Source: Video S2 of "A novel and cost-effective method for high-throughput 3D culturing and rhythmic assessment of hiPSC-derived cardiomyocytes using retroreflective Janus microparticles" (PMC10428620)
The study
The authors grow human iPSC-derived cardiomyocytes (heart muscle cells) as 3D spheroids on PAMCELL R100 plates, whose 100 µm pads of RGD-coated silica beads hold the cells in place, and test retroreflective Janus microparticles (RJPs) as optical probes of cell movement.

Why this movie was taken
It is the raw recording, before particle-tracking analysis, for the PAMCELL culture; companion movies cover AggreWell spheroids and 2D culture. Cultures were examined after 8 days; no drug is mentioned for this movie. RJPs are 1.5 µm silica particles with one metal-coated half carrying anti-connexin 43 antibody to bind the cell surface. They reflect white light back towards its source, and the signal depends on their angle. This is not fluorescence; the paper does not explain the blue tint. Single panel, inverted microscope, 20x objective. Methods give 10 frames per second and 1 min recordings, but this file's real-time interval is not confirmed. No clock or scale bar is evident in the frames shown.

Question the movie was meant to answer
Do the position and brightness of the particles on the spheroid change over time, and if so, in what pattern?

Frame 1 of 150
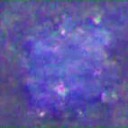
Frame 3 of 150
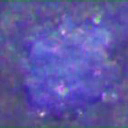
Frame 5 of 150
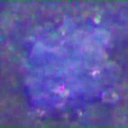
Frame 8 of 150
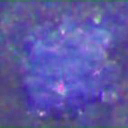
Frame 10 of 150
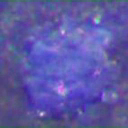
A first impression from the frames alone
The largest particle cluster reverses its beat response as its resting brightness drifts down, like a reflector moving across its angular peak. Seen: the resting spot fades gradually (bright at 8-36, weaker at 64-86, dim at 94-132, faintest at 150). It usually weakens at contraction early on (43, 52, 69) but mostly brightens late (107, 137-138 and 145 against neighbouring resting frames). The margin spots keep dimming fully. Inference: the beat tilt may be unchanged while the resting cap angle drifts past its reflecting maximum, so the same tilt first lowers and later raises the return. This would explain fading and sign reversal together, which partial detachment or internalisation alone does not. It predicts a crossover, perhaps around frames 78-97, with a weak or double-peaked response within one beat. It matters because the sign and size of one particle's signal would depend on slow drift as well as contraction.

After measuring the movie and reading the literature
Particle cluster fades and its beat-dimming weakens
On one beating ball of heart cells, the largest patch of reflective particles fades over 16 beats and dims less at each contraction; the whole patch still dims in most late beats, and an apparent switch to brightening is mostly red light and movement.

Missing tests first: tilt calibration, uncompressed high-speed recording and a marker for particles inside cells are not available, so the cause of this fade cannot be tested here. All counts concern one patch on one spheroid over sixteen beats.

What is seen. The patch of reflective particles fades at rest, from 45 to 33 luma units, while the top and bottom-left spots gain brightness. Its dimming at each contraction weakens, from 7.5 to 2.7 units. It does not reverse as a whole: 14 of 16 beats still dim in luma and 16 of 16 in green. Red brightens in 5 of the last 8 beats, with a mean not clearly above zero. Frames 107 and 145 are genuine red increases at contraction; 137-138 belong to the rebound, which was present early too.

The strongest apparent reversal is the lower-right lobe. Following tissue motion, it changes from -7.5 to +5.9 luma units. Following the patch itself, it changes from -11.8 to +0.7, so its dimming disappears but most of the brightening is movement. Only 5 of 114 patch pixels switch sign clearly in luma; four control spots give 0, 0, 0 and 1.

Is this one reflector passing its brightest angle? That requires contraction brightness to rise as the resting angle passes the peak. It falls in the whole patch in luma and red, and in the lower-right lobe in every alignment and in luma, red and green. It is not significant in whole-patch green, and is flat in luma in the upper and left lobes. Double peaks near the crossover are too few to decide: 2 of 3 beats in red, 1 of 3 in luma. The single-reflector reading is not supported, but a peak crossing mixed with other loss is not excluded.

I prefer, at about 55%, a composite patch whose parts respond differently and fade unequally. Dimming and brightening areas coexist from the first beats, and the upper and left parts keep dimming. A test for several independent patterns did not help, because the margin spots also need two, and the parts are not resolved as particles.

Elsewhere, 2 of 3 particles in 2D fade and 0 of 3 change response; 0 of 9 AggreWell spots repeat the combination, though two show small response changes. The paper plots displacement and names angle dependence as a limitation. Rotation-dependent blinking and motion artefacts in beating tissue are known. What remains new is small: in this patch, brightness response is not a stable measure of contraction.

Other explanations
1. One reflector passing its angular peak (whole patch about 10%; lower-right or red core alone about 20%). For: the fade and the loss of dimming coincide; the paper says the signal is angle-dependent; two-peaked R beats occur in 2 of 3 beats near the predicted crossover (9-11) vs 3 of 13 elsewhere, though luma has 1 of 3 vs 3 of 13, too few to decide. Against: with unchanged tilt, contraction brightness should rise as the resting cap passes the peak. It falls in the whole patch (luma rho -0.61, p 0.013; R -0.74, p 0.001) and in the lower-right lobe in all three alignments and in luma, R and G (rho -0.53 to -0.79). Not decisive: the fall is not significant in whole-patch G (p 0.16), or in the upper and left lobes in luma, where it is flat; and added brightness loss could mask a rise.
2. Slow waveform change, spot decaying before the next beat: seen in S3 (end-diastole 55 to 4), which thresholding exaggerates; raw luma decay has no trend (rho -0.21). About 20%, descriptive and overlapping.
3. Colour coding and movement explain the positive part of the reversal: likely for part; they cannot explain weaker dimming in luma and G after co-moving correction.
4. Whole-field focus, light or bleaching: under 5%; top and bottom-left spots brighten. Local focus change untested. About 0.6 px tissue drift does not remove the effect.
5. Particle loss or internalisation: gradual fade, untested, about 20%, may coexist with the composite patch.

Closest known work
Nearest: PMC10428620 (opened, source): same probe and movie, angle dependence stated in general; what is left is the measured fade with weakening dimming in one patch. PMC6427369 (opened): blinking of free half-gold Janus beads from rotation; same principle, no cells or beating. PMC13063818 (opened): Janus-particle scattering depends on orientation and wavelength; fits channels behaving differently, not retroreflection or beating. PMC5638882 (opened): gold nanorods on live cells; rotation and z-motion can be confused. PMC5429696 (opened): threefold brightness change with orientation. PMC6224482 (opened): heart motion distorts fixed-pixel traces, cured by co-moving measurement; same problem as the lower-right lobe, but dye signals. PMC6517456 (opened): counted RJP labels, no match for angle.

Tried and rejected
Apertures of 4, 6, 8 px, moving aperture and two rest references: weaker dimming in luma throughout; G at r 4 px has no trend (p 0.35) and relative luma at r 4 px none (p 0.18). Brightest pixel shows no trend (rho 0.06). Blue shows no change of response in absolute units (p 0.23 at r 6). Tissue registration left the lower-right flip; cluster co-moving registration reduced it to near zero. Rank test did not separate the patch from margin spots. Double-peak count inconclusive. The right spot's response also weakens in its last two beats and top and bottom-left R dimming grows, so changing responses are not unique to the cluster. Other right, top and bottom-left pixels show no flips in the same test. P values treat beats as independent and many measures were tried.

